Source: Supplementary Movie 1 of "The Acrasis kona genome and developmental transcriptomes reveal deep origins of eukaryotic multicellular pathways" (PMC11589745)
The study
The authors sequence the genome of Acrasis kona, an amoeba that feeds as single cells and can aggregate into a multicellular fruiting body, and its transcriptomes at growth, aggregation and spore germination. They compare its development with that of Dictyostelium discoideum, a distantly related amoeba that also aggregates.

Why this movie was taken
It shows living A. kona amoebae in the single-celled stage, co-cultured with D. discoideum. It is one greyscale transmitted-light view with a relief-like look; no fluorescent marker is mentioned, and the optics are not stated. No labels mark the species; the paper describes A. kona amoebae as much larger (about 8 to 10 fold) than dictyostelid amoebae. The strains used in the movie, and the nature of the small granules and debris, are not stated. It is described as real time, but no clock, frame interval or scale bar is given (327 frames, 696 by 520 pixels).

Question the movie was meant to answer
How do A. kona amoebae look, move and behave when they share a dish with D. discoideum cells?

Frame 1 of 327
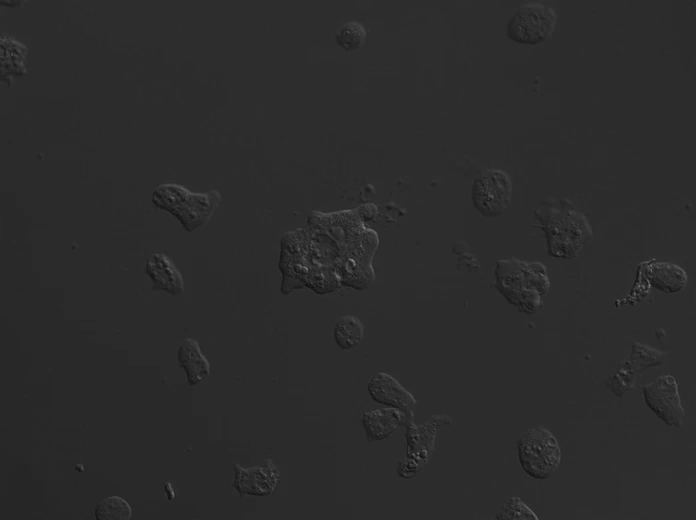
Two distantly related amoebae share this dish as separate crawling cells. The broad, many-lobed cell at the centre is probably Acrasis kona, since it covers several times the area of its neighbours; most of the smaller cells are then probably Dictyostelium discoideum, though size alone cannot exclude an unusually large, multinucleate Dictyostelium.

From other work, both crawl by actin-driven pseudopods. Dictyostelium, an amoebozoan, extends actin-rich pseudopods and blebs, while Acrasis, a heterolobosean, pushes out blunt lobes, often in sudden surges of cytoplasm. Both eat microbes by phagocytosis and pump out water with contractile vacuoles. Both can aggregate when starved, so the comparison asks how differently built cells arrive at similar multicellularity; this movie probes the single-celled starting point.

At this moment the large cell is spread flat with rounded lobes around its whole edge, so no single front dominates. Its granular cytoplasm holds several vesicles, which could be food or contractile vacuoles. Some smaller cells are elongated or angular, as crawling cells are, and others are rounded, perhaps resting or loosely attached. A few touch, but there are no streams or mounds, so the population is not visibly aggregating. Whether the large cell travels, or engulfs its neighbours, needs later frames.

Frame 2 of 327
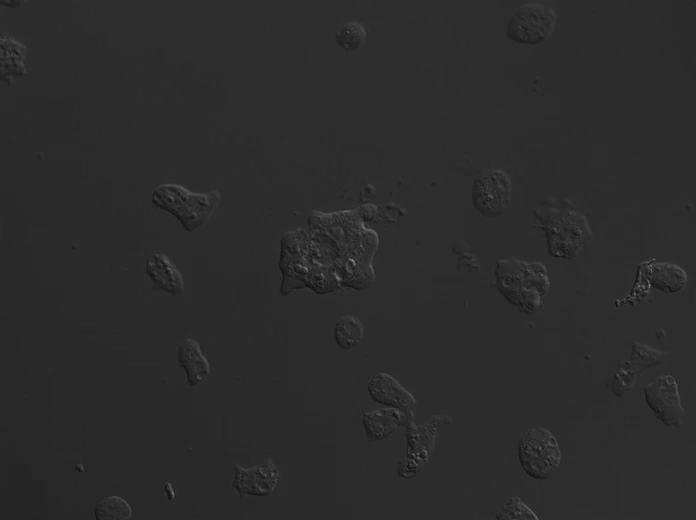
Neither kind of amoeba visibly changed over this single frame step. The large, probable Acrasis cell keeps the same lobes around its edge, and its vesicles hold their places in the granular cytoplasm, so no surge of cytoplasm into a lobe can be seen. The smaller cells also keep their outlines and contacts, including the touching group below the large cell.

This stillness does not mean the cells are inactive. Pseudopods in crawling amoebae generally take seconds to extend, because actin must assemble or cytoplasm must be squeezed forward, and if the movie is truly real time, one frame probably lasts only a fraction of a second. The interval does argue against an abrupt event, such as a fast bleb or a contractile vacuole collapsing, at this moment. Whether the large cell chooses a front remains open.

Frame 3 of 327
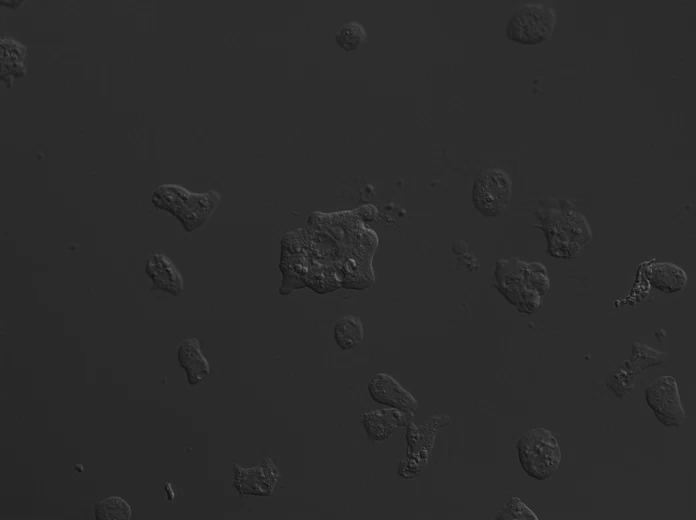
The amoebae again hold their positions and shapes, so no cell has committed to a new direction over this step. The whole picture sharpens at this frame, cells and empty background alike, as compressed video does when it refreshes. Slight changes at cell edges therefore cannot be read as protrusion: the elongated small cell below and to the left of the large one keeps both ends in place, and the large, probable Acrasis cell keeps all its lobes, including the knob at its upper right and the point at its lower left.

The loose granules beside its upper right knob also keep their arrangement within what the refresh allows. Whether they are stuck to the surface or free in the medium cannot be told yet, and nothing shows the cell capturing them as food. The steadiness of both kinds of amoeba fits attached cells between bouts of protrusion.

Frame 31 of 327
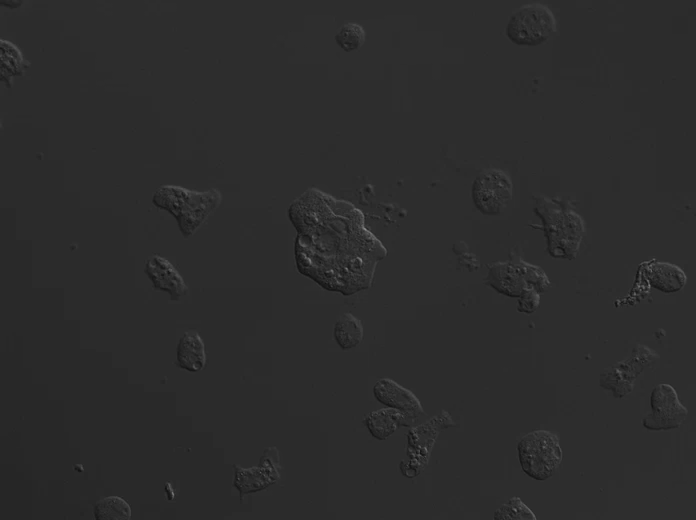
The large, probable Acrasis cell has broken its stalemate between lobes by pouring cytoplasm into a blunt pseudopod at its upper left. The lobe starts as a granule-poor cap, fills with fine granules within a few frames, lengthens, then broadens and merges with the body, while the large vesicles stay behind. Clear cap first and granular inflow second suits pressure-driven, bleb-like expansion powered by actomyosin, though local actin assembly could contribute. The cell tests other edges too: clear caps swell briefly along the lower margin and are absorbed, a thin one runs along the right side, and a rounded bulge replaces the shrinking knob at the upper right. The lower left point is drawn in. Several edges are still competing, so the cell is repolarising rather than travelling steadily. A round vacuole becomes distinct at its left edge.

The smaller cells change less. The elongated one at lower left draws in its lower end and shortens, keeping a vacuole there. The cell to the right of Acrasis spreads leftward while a knob stays constricted at its lower end; this could be its rear or a separate small cell partly overlapped by it. The rounded cells barely move, and no neighbour is engulfed.

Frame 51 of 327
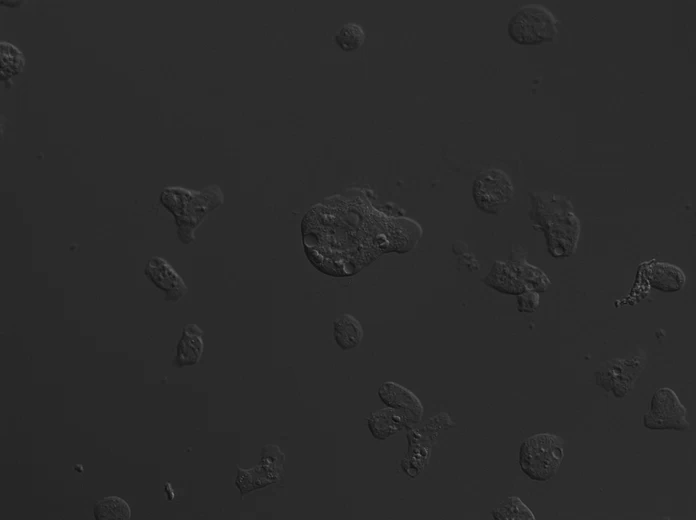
The large, probable Acrasis cell has now polarised to the right, abandoning the upper left lobe that seemed to be winning. A smooth, almost granule-free cap first bulges from its right side, then fills with granules and merges into the body. A small knob next appears nearby and surges into a long, blunt pseudopod within a few frames. The clear cap followed by granular inflow suggests pressure-driven, bleb-like expansion, though actin assembly may help. The left and lower edges smooth and draw inward, probably by actomyosin contraction, so the body now shifts rightward rather than only changing shape. One vesicle has reached the lobe's base, while most large ones stay behind. The upper margin meets the loose granules, but uptake is not evident.

The smaller cells reshape more slowly: the one at lower left extends a small cap at its upper end, and the three-armed cell lengthens its lower arm. This contrast in speed supports the proposed identities without proving them.

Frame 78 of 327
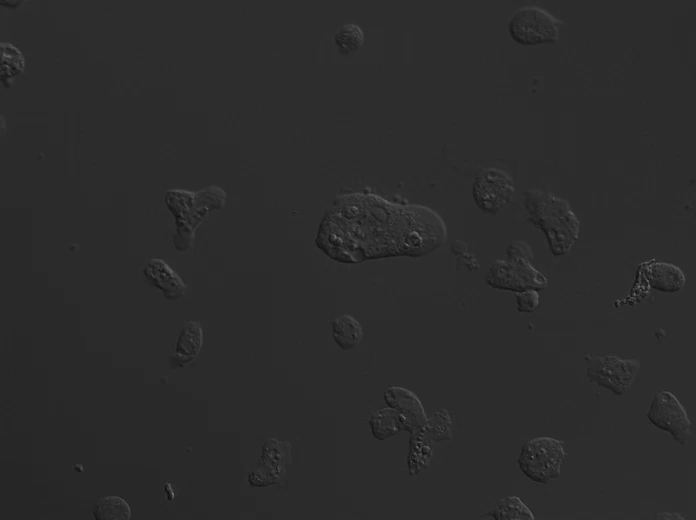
The large, probable Acrasis cell has turned its rightward polarity into directed crawling, becoming a smooth, elongated body with one broad front. Its long pseudopod first stops advancing and widens until its narrow neck is absorbed. A nearly granule-free cap then spreads across the right end, and the front advances steadily. The rear keeps drawing in even while the front stalls, which suggests that actomyosin contraction there helps drive cytoplasm forward, although front adhesion and actin assembly could also pull. Internal flow fits this: the bright vesicle travels forward with the granular cytoplasm, leaving a clearer rim ahead.

The large round vacuole at the rear edge collapses within about two frames, from a full sphere to a flattened remnant to nothing, while the vesicles beside it and a second vacuole at the lower rear stay sharp. A contractile vacuole expelling its water is therefore the likely reading, rather than a change of focus.

The loose granules remain outside along the upper margin.

Smaller cells mainly reshape: the one at far right lengthens and tapers, while the lower-left cell loses its upper cap and extends its lower end, so its polarity is still unsettled.

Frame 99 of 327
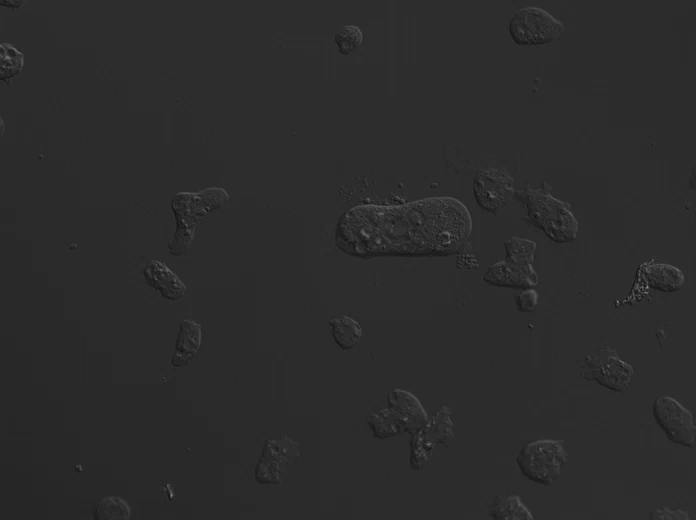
The large, probable Acrasis cell keeps its rightward polarity and settles into steady crawling without sending out a competing lobe. Its broad front and its rear advance together, while the body narrows and lengthens slightly and the rear becomes smoother. Vesicles near both ends move forward a little faster than the cell edges, supporting forward cytoplasmic streaming, probably driven by rear actomyosin contraction with actin assembly and adhesion helping at the front. The waist beside the loose granules stays almost fixed as cytoplasm passes it. These granules remain outside, and the front reaches another granule cluster without visibly engulfing it.

The second vacuole, at the lower rear, vanishes in a single frame step while the neighbouring vesicles stay sharp, and the plane of focus shifts only a few frames later. Together with the rear vacuole lost earlier, this points to contractile vacuoles discharging one after another at the back of the cell. Smaller round vacuoles are already visible beside the empty place, probably the next to fill.

The smaller cells mostly reshape in place: the three-armed one draws in its left corner, and the one ahead of Acrasis squares off its upper lobe while retracting its right corner. The rounded body below that cell now lies separate from it.

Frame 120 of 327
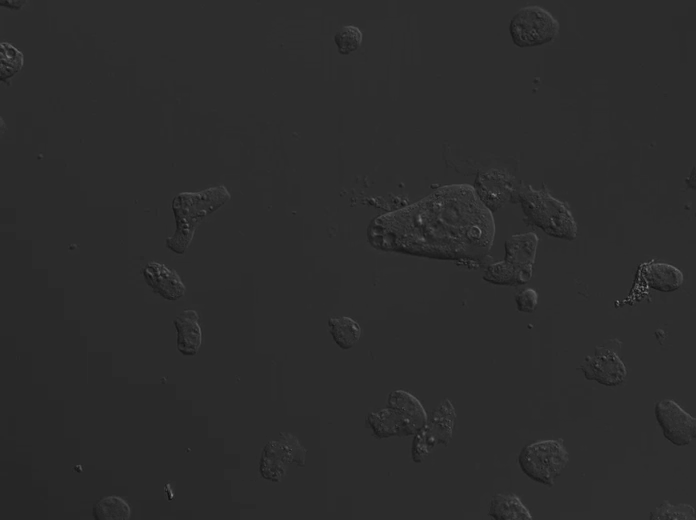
The large, probable Acrasis cell keeps crawling rightward but reshapes from a capsule into a wedge, its front fanning out as its rear tapers. The rear gains slightly more ground than the front, so the body shortens while cytoplasm spreads sideways into the leading half, and the ring-like vesicle is carried forward with it. Rear actomyosin contraction probably drives this flow, with adhesion and actin assembly possibly holding the front wide.

About four round vacuoles now crowd the narrow tail, where the earlier ones vanished. They enlarge over this interval, so they are probably contractile vacuoles refilling, though sharper focus adds to their clarity. Another heterolobosean amoeba carries one or more contractile vacuoles (PMC10434026), so several at once would not be unusual.

The upper front meets a rounded small cell and flattens against it. No phagocytic cup is evident, and the neighbour stays outside; the front neither recoils nor turns.

The lower-left small cell draws in its lower end and advances its upper end, reversing the direction I noted earlier. The cell near the top right edge keeps its rounded shape with only a small point on its right side.

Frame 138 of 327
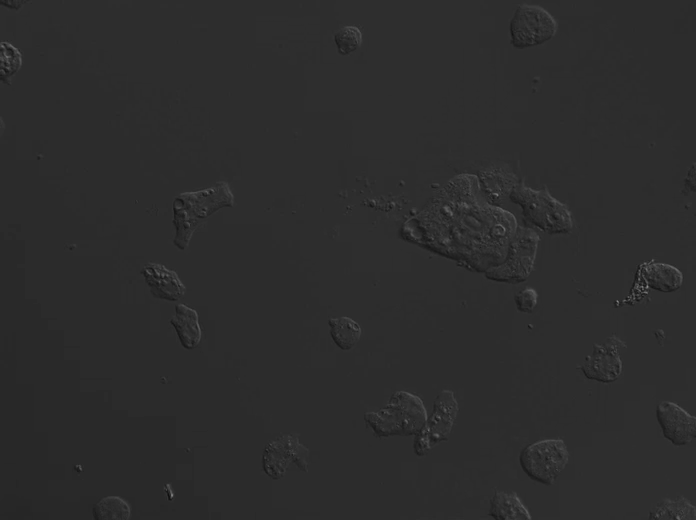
The large, probable Acrasis cell keeps crawling rightward, but contact with its neighbours now shapes its front. The rounded upper neighbour stays put while cytoplasm advances on either side of it, so the single broad front becomes two lobes with a notch between them. The lower lobe moves into the gap and flattens along the bent cell ahead, filling its concave side. The neighbours probably act as passive obstacles to a pressure-driven front, though local adhesion could also hold the edge back. Both retain separate outlines; some overlap is possible, but no phagocytic cup is evident.

The rear again gains more ground than the front, so the body shortens as the ring-like vesicle travels forward. The four tail vacuoles become three larger ones, perhaps by fusion, and then the one at the very tip disappears within about two frames while the others remain. This repeats the earlier collapses and supports contractile vacuoles emptying at the rear. The tail leaves most loose granules behind, showing no bulk uptake.

The lower-left small cell continues upward, almost reaching its neighbour, which supports its reversal; the three-armed cell narrows its lower arm.

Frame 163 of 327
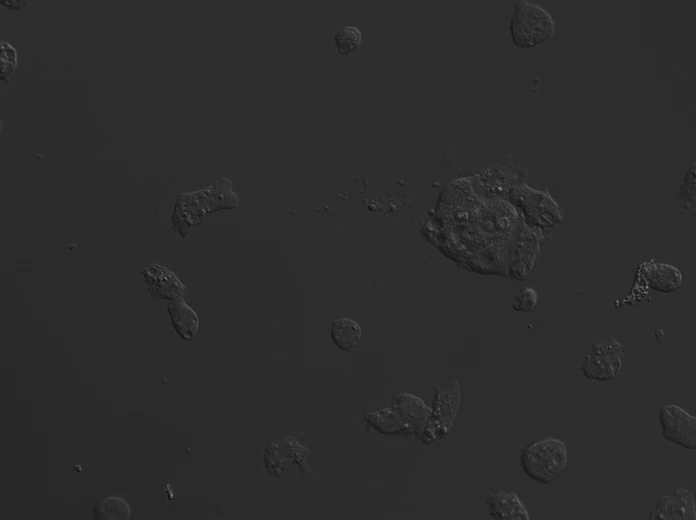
The large, probable Acrasis cell is compacting against its neighbours: its tail keeps drawing in while its upper front lobe, beside the ring-like vesicle, gains little ground. That lobe now abuts a third cell, the elongated one above the bent neighbour. The wedge becomes rounder as rear vesicles move forward and the upper rear margin bulges around the rounded neighbour. Continued actomyosin contraction behind a hindered front would do this, pushing cytoplasm sideways, though weaker traction at the front is possible.

Cytoplasm still advances along the lower edge, and the bent neighbour's lower limb there narrows to a strip. The limb may be retracting, squeezed or partly overlapped; its outline persists and no phagocytic cup is visible, so engulfment is not supported. The elongated neighbour draws in its far right end, whereas the bent one puts out short spikes on its free side. One of the two tail vacuoles disappears, again while the other remains, which fits another emptying.

Among the smaller cells, the lower-left one reaches its upper neighbour, the three-armed cell withdraws its lower arm, and the right member of the lower group extends a thin upper front while its lower end shortens, as expected for crawling upward.

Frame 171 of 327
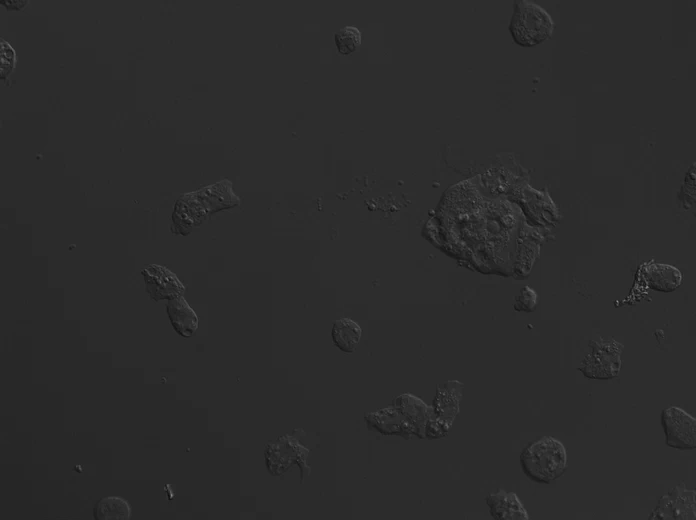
The large, probable Acrasis cell has stalled against its neighbours: its tail, lower edge and front hold almost the same positions, so the inward drawing of the rear seen earlier has nearly stopped. Its cytoplasm is not frozen, because the ring-like vesicle and the round body beside it edge slightly toward the front within a nearly fixed outline, and a smooth, granule-poor band becomes visible along the bent neighbour. Contraction is therefore probably balanced by resistance at the blocked front, although the interval is short and the cell could also be pausing before choosing a new direction. More granules look distinct inside it, but the whole picture sharpens at this frame as the compressed video refreshes, so this is not evidence of uptake. The neighbours keep their outlines, again without a visible phagocytic cup.

The smaller cells make modest changes. The three-armed cell becomes more evenly elongated as its lower end rounds off. The lower-left cell draws its rear up slightly while staying against its neighbour; neither shows fusion or engulfment. The right member of the lower group broadens its thin upper front, consistent with continued protrusion there.

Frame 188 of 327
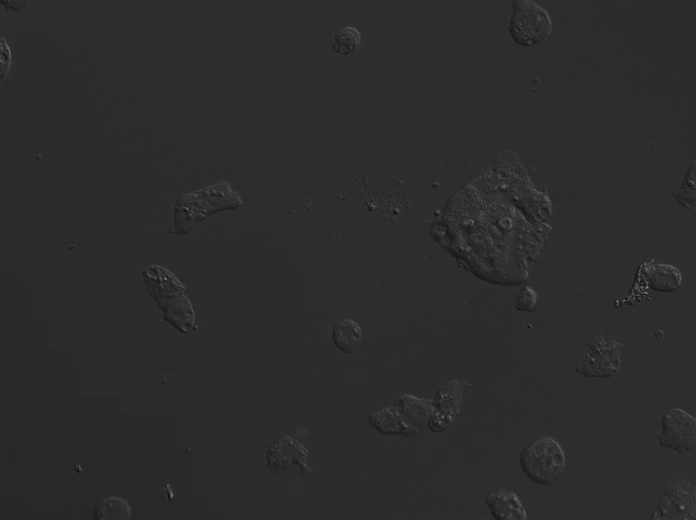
The large, probable Acrasis cell ends its stall by finding a way past the obstruction: it pushes a smooth, granule-poor lobe out of its lower front, beneath its neighbour's lower limb. The lobe advances gradually until its tip lies close to the small rounded cell below. The tail resumes drawing in, while the ring-like vesicle hardly moves. Rear contraction is therefore probably shifting cytoplasm toward the least-resisted edge, with actin assembly possibly helping the lobe spread. The earlier stall now looks like a brief pause before redirection.

The bent neighbour's limb loses its lower tip, fitting retraction, though Acrasis could partly cover it. The elongated neighbour above draws in its far right end and spreads toward the rounded one. No phagocytic cup is visible; the rounded neighbour's border is fainter, but that does not establish engulfment.

The lower-left cell draws its rear upward and compacts against its partner. Their waist becomes shallower, suggesting closer apposition or overlap rather than proven fusion. The right member of the lower group keeps extending its upper front.

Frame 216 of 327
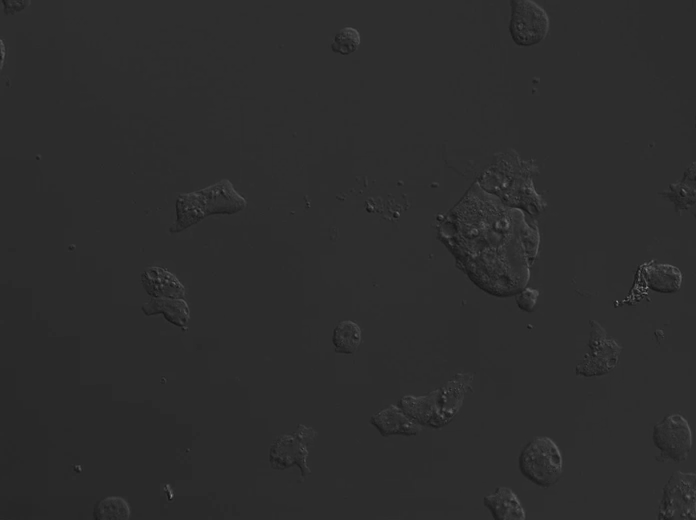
The large, probable Acrasis cell turns its escape lobe into the leading front, so its axis swings from rightward to downward. The lobe advances until it meets the small rounded cell below, which is barely displaced. The tail draws in behind and shows a round vacuole again, while the ring-like vesicle hardly moves, so rear contraction probably feeds the lobe without carrying every vesicle along.

A smooth, granule-poor margin also becomes distinct along the bent neighbour, whose visible part shrinks to a sliver as its outer edge draws inward. Retraction or overlap by Acrasis could explain this. The upper neighbour's border is sharp again, so its earlier faintness was probably focus or overlap rather than uptake.

The lower-left pair now shows a clear cleft, and its lower member pushes an arm leftward, which argues against fusion. The small cell below and to the right of Acrasis gradually extends a thin, tapering protrusion upward, probably actin-driven, while its base stays put.

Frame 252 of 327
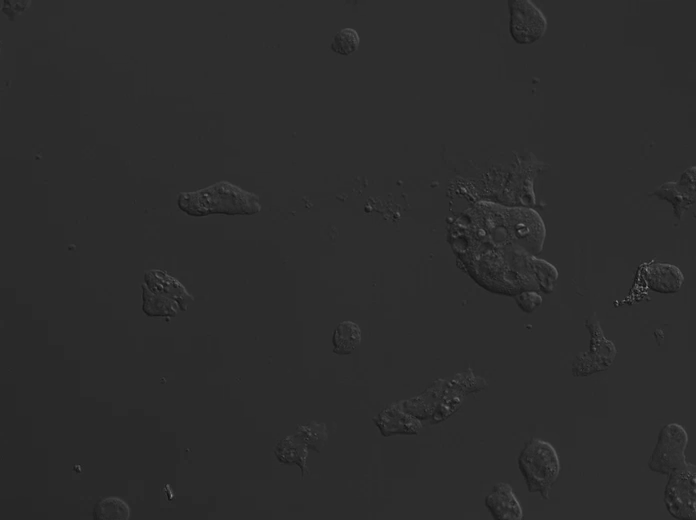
A neighbour touching the large, probable Acrasis cell bursts. The rounded cell at its upper margin keeps its curved outline for many frames, then loses it within a single frame step and leaves a ring of granules spreading outward to the left. So abrupt a loss of outline with scattered contents means membrane rupture rather than crawling. Pressure or injury from Acrasis is possible, but Acrasis is withdrawing its shoulder there and the elongated neighbour overlaps the same cell, so the cause is not shown. The elongated neighbour survives as a flattened cell beside the remains.

Acrasis itself abandons the downward lobe, which stalls beside the small rounded cell, and redirects cytoplasm rightward. A smooth lobe swells gradually from its upper right side, and the ring-like vesicle now follows. Vacuoles crowd the tail, consistent with rear contraction feeding a less-resisted edge. The round, smooth body at mid-cell, seen since early in the movie, becomes distinct again and may be the nucleus.

The bent neighbour, already a sliver, is overlapped by Acrasis, and a knob grows from its lower end out of the notch between the two Acrasis lobes. It is probably being squeezed or crawling out from beneath, though a second Acrasis lobe is possible.

The lower-left pair compacts. The formerly three-armed cell becomes smoother and extends its right end.

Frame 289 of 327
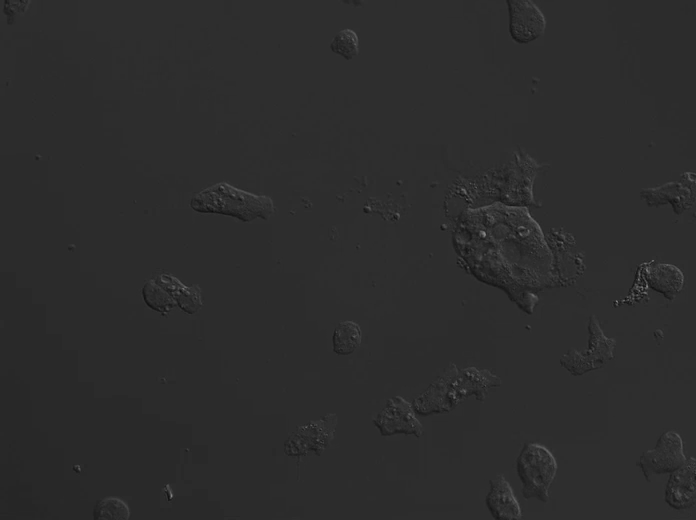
A second neighbour bursts against the large, probable Acrasis cell. The knob at its right edge loses its outline in one frame step, and its granules spread outward over the next several frames into a ring much like the remains of the rounded cell at the upper left. The bent neighbour is the likeliest source: the knob grew from its lower end, and the bright specks of its overlapped part inside the Acrasis outline fade as the granules spread. A ruptured Acrasis lobe is less likely, since the body keeps its size and closes smoothly. My emphasis on harmless emergence was therefore incomplete. Squeezing by Acrasis, an attack by it, or fragility of these cells could each cause rupture, and the frames do not separate them.

Just before the rupture, Acrasis cytoplasm fills the notch above the knob; afterwards a broad granule-poor region appears inside, where the neighbour had been overlapped. Neither remains nor granules are seen taken up. The small cell below stays attached and is drawn into a point.

Elsewhere, the left member of the lower group separates from the rest, favouring distinct cells over fusion, and the lower-left pair regains its waist. The formerly three-armed cell advances both ends rightward, so it is now truly crawling.

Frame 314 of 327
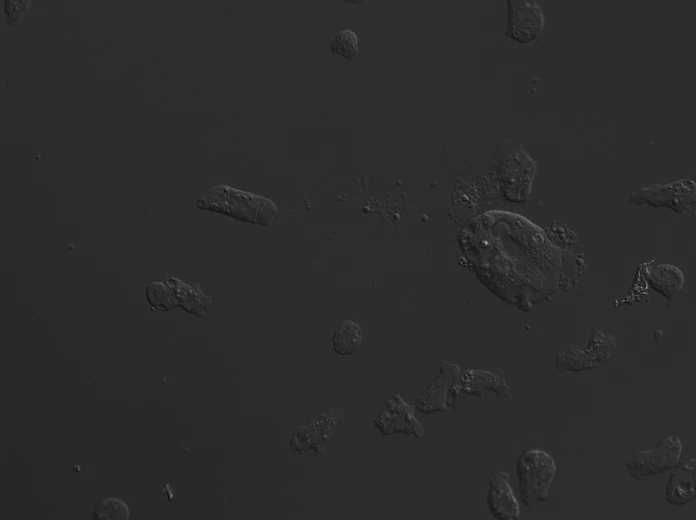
The large, probable Acrasis cell is resuming slow rightward movement and rounding into a smooth oval. Its left edge draws in, its right margin advances gradually across part of the granule spray, and the ring-like vesicle shifts toward that front. Continued rear contraction probably supplies this flow. The outer granules mostly hold their places, so overlap is clearer than feeding.

The small pointed cell below shrinks to a knob as the Acrasis margin spreads around it on both sides. It is probably being overlapped or compressed; partial engulfment is possible, but no phagocytic cup is resolved.

The elongated upper neighbour withdraws into a compact body, opening a gap between itself and Acrasis. It thus survived the contact in which the two other neighbours burst, and the granular remains of the rounded cell now lie apart to its left.

Among the smaller cells, the lower-right one draws back its tapering arm and spreads leftward. Below Acrasis, the elongated outline beside the separated cell shows a cleft and an upward arm. Three cells formed this group at the start, so the two overlapping members are most simply moving apart again rather than dividing. The formerly three-armed cell keeps crawling rightward behind a blunt front.

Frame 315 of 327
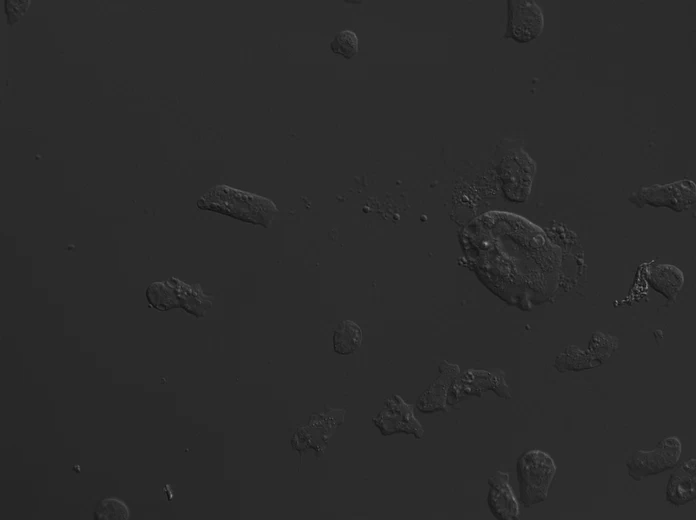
Neither kind of amoeba clearly changed course over this single frame step. The large, probable Acrasis cell stays a smooth oval, with its ring-like vesicle and right margin almost in place, so its slow rightward advance is too small to resolve here. The granule spray also keeps its arrangement, giving no sign of uptake. The knob at the lower margin looks less distinct, but fine detail sharpens in many cells at once, so this does not show further compression or engulfment.

The touching pair at lower left keeps its waist, which still favours two apposed cells. The right member has a ragged, finger-like edge at its free end, probably small actin-rich protrusions, while the left member stays rounded; the edge's apparent slight extension is within the change in image sharpness. The lower-right cell's upper arm looks blunter, perhaps continuing its withdrawal, but one step cannot establish that.

